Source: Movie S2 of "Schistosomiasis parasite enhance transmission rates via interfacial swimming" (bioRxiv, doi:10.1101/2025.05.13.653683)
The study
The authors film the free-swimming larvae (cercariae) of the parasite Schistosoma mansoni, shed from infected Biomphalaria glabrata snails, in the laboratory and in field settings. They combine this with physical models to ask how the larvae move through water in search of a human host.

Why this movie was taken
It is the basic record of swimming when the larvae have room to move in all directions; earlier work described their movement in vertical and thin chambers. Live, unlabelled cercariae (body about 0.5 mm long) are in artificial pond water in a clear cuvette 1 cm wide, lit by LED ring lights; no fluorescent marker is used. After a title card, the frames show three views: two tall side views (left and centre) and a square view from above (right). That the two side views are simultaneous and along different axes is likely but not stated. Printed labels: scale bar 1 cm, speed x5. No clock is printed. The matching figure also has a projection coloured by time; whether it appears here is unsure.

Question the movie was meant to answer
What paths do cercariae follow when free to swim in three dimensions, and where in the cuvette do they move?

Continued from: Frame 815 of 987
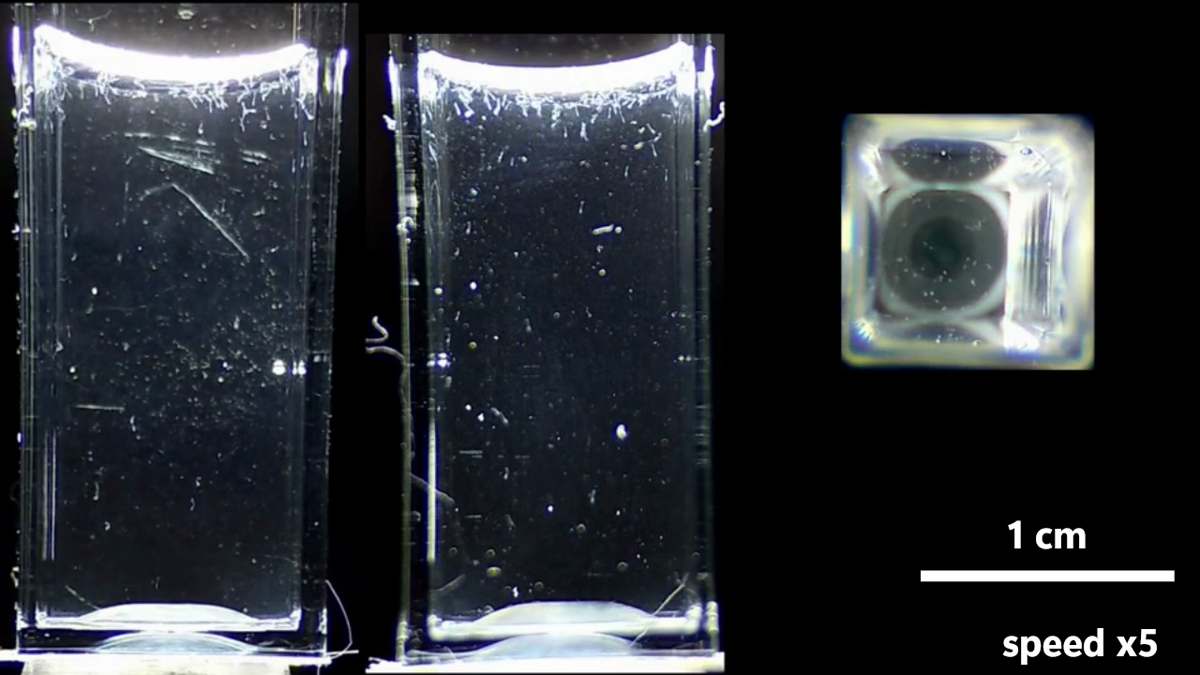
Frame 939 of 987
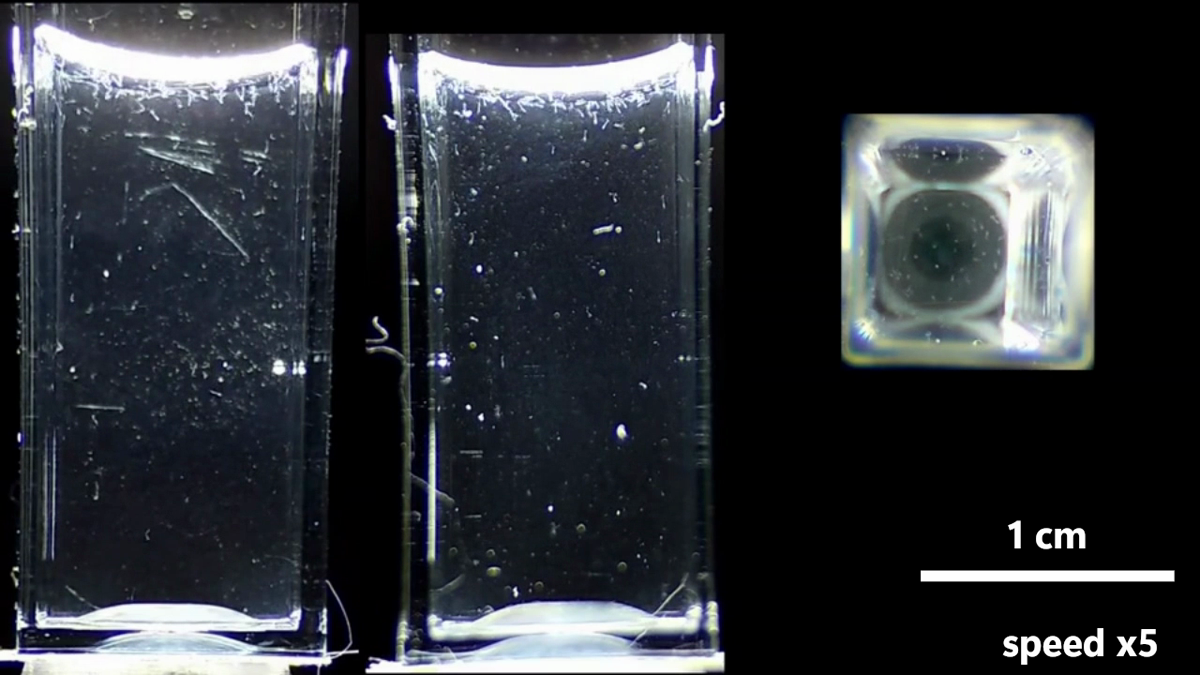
Two cercariae climb together through the open water, the kind of return that could keep the surface layer supplied. In side view 2 a large bent body first hovers at mid-depth, then resolves into two larvae that rise side by side, less than a body length or two apart, by about 10 mm with 1 to 2 mm of sideways drift. Side view 1 shows the same pair at matching depths, so this is not one larva doubled by reflection. They had probably been touching or entangled, which would explain the hovering: once apart, both rise at a nearly steady pace. The thicker end trails below, which fits tail-first swimming. I lose them among other larvae under the fringe.

The water is circulating slowly, as fine particles now show clearly, rising on one side of each view, sinking on the other and crossing near the floor. The pair climbs at least five times faster than those particles, so the current adds little. Another larva goes the other way: in side view 2 it corkscrews down by about 5 mm in swings about 1.5 mm wide, with matching loops in side view 1. It is swimming, but without gaining height. The surface layer keeps its depth, and no heap of larvae appears on the floor.

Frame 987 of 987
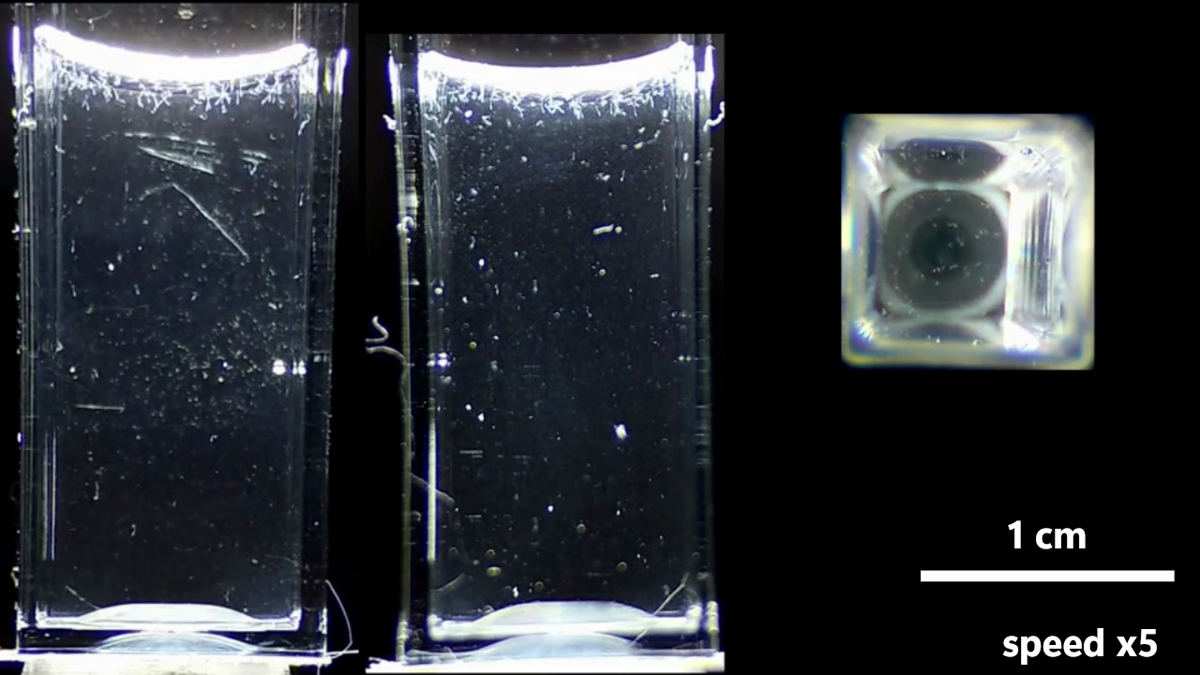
The cercariae end the movie as they were at its start, crowded beneath the surface while a few individuals roam below. In side view 2 one larva near the wall leaves the fringe obliquely downward and then levels off, about 3 mm sideways and 2.5 mm deeper overall. A larva reaches the same depths beside the wall in side view 1, so the path probably runs parallel to that wall. This matches the first half of the U-shaped excursions seen before, and simple sinking would not give so much sideways travel, so tail thrust in a tilted body is likely. Deeper down, the corkscrewing larva descends a further 1.7 mm while swinging to one side and back; its loops show that it is swimming, although sinking and slowly descending water could add to its loss of height.

Together with the long climbs, these excursions support a surface layer whose members come and go: one larva was followed down from the fringe and back, and the slow circulation of the water, too weak to explain the fast tracks, does not clear the layer. The upward bias is probably useful for meeting skin near the surface, but whether gravity, light or surface contact sustains it remains untested here.

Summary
*Schistosoma mansoni* cercariae are non-feeding larvae driven by a fork-tipped tail. Being slightly denser than water, they can stay high only by swimming or by being held at the surface. A crowded layer within about 2 mm of the air–water surface was present from the start and persisted through frame 987, while bodies within it bent, tilted and shifted. From about frame 279 to 525 one larva left this layer, swam a U about 2.5 mm deep and 4.5 mm wide, and returned. From about frame 285 to 767 another rose some 17 mm from near the floor at a steady pace. By frame 567 several larvae had dropped below the layer near one wall; by frame 815 most had left that water, probably by swimming back. Between frames 847 and about 920 two larvae climbed about 10 mm side by side, while another corkscrewed slowly downward. Fine particles show that the water itself circulates slowly throughout. Playback changes from x1 to x5 at frame 769 and no clock is printed, so I give frame numbers. The layer is probably maintained by intermittent, individually powered swimming.

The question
This movie answers the question in good part. Where larvae move: most visible larvae stay just beneath the surface, a few roam at all depths, and no obvious heap lies on the floor. Glare at the surface and floor could hide others, and the layer's formation is not shown. Paths take at least four forms: steady, nearly vertical climbs (285–767, 847–920), U-shaped excursions below the surface (279–525, 575–767, with the first half of another at 955–987), loops and corkscrews in mid-water (63–767, 815–987), and slow vertical drift. The fast paths outrun the particles at least five-fold; the slow drift may owe much to the current. Several larvae could be matched between the two side views by depth and timing, so those views are probably simultaneous and give partial three-dimensional paths. None was matched to the view from above, and horizontal movement within the surface layer could not be followed. The title card mentions "interfacial swimming", but my answer rests on the recorded positions and motions.

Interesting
1. Larvae repeatedly dive from the surface layer, level off and swim back up along a smooth U. I am confident of the shape, seen in two views. It could come from a larva pitched downward that rights itself because of its uneven weight, or from active steering. High-speed imaging of body tilt through the turn would separate these.

2. A larger body, probably two larvae in contact, hovered at mid-depth, then separated, and both climbed at once (815–920). Contact may cancel their thrust or impede their tails, or separation may simply coincide with renewed swimming. I am confident of the joint climb, less so of the earlier contact. Higher magnification of touching pairs would help.

3. Several larvae dropped from the layer near one wall, many hanging upright with the thick end down, and later left (513–783). This happened on the side where the water slowly descends, so a shared pause, contact or the current could each contribute. I am fairly sure of the departure, less sure of the return. Tracer beads with calibrated timing, and runs with varied larval density or with temperature gradients removed, would separate these.

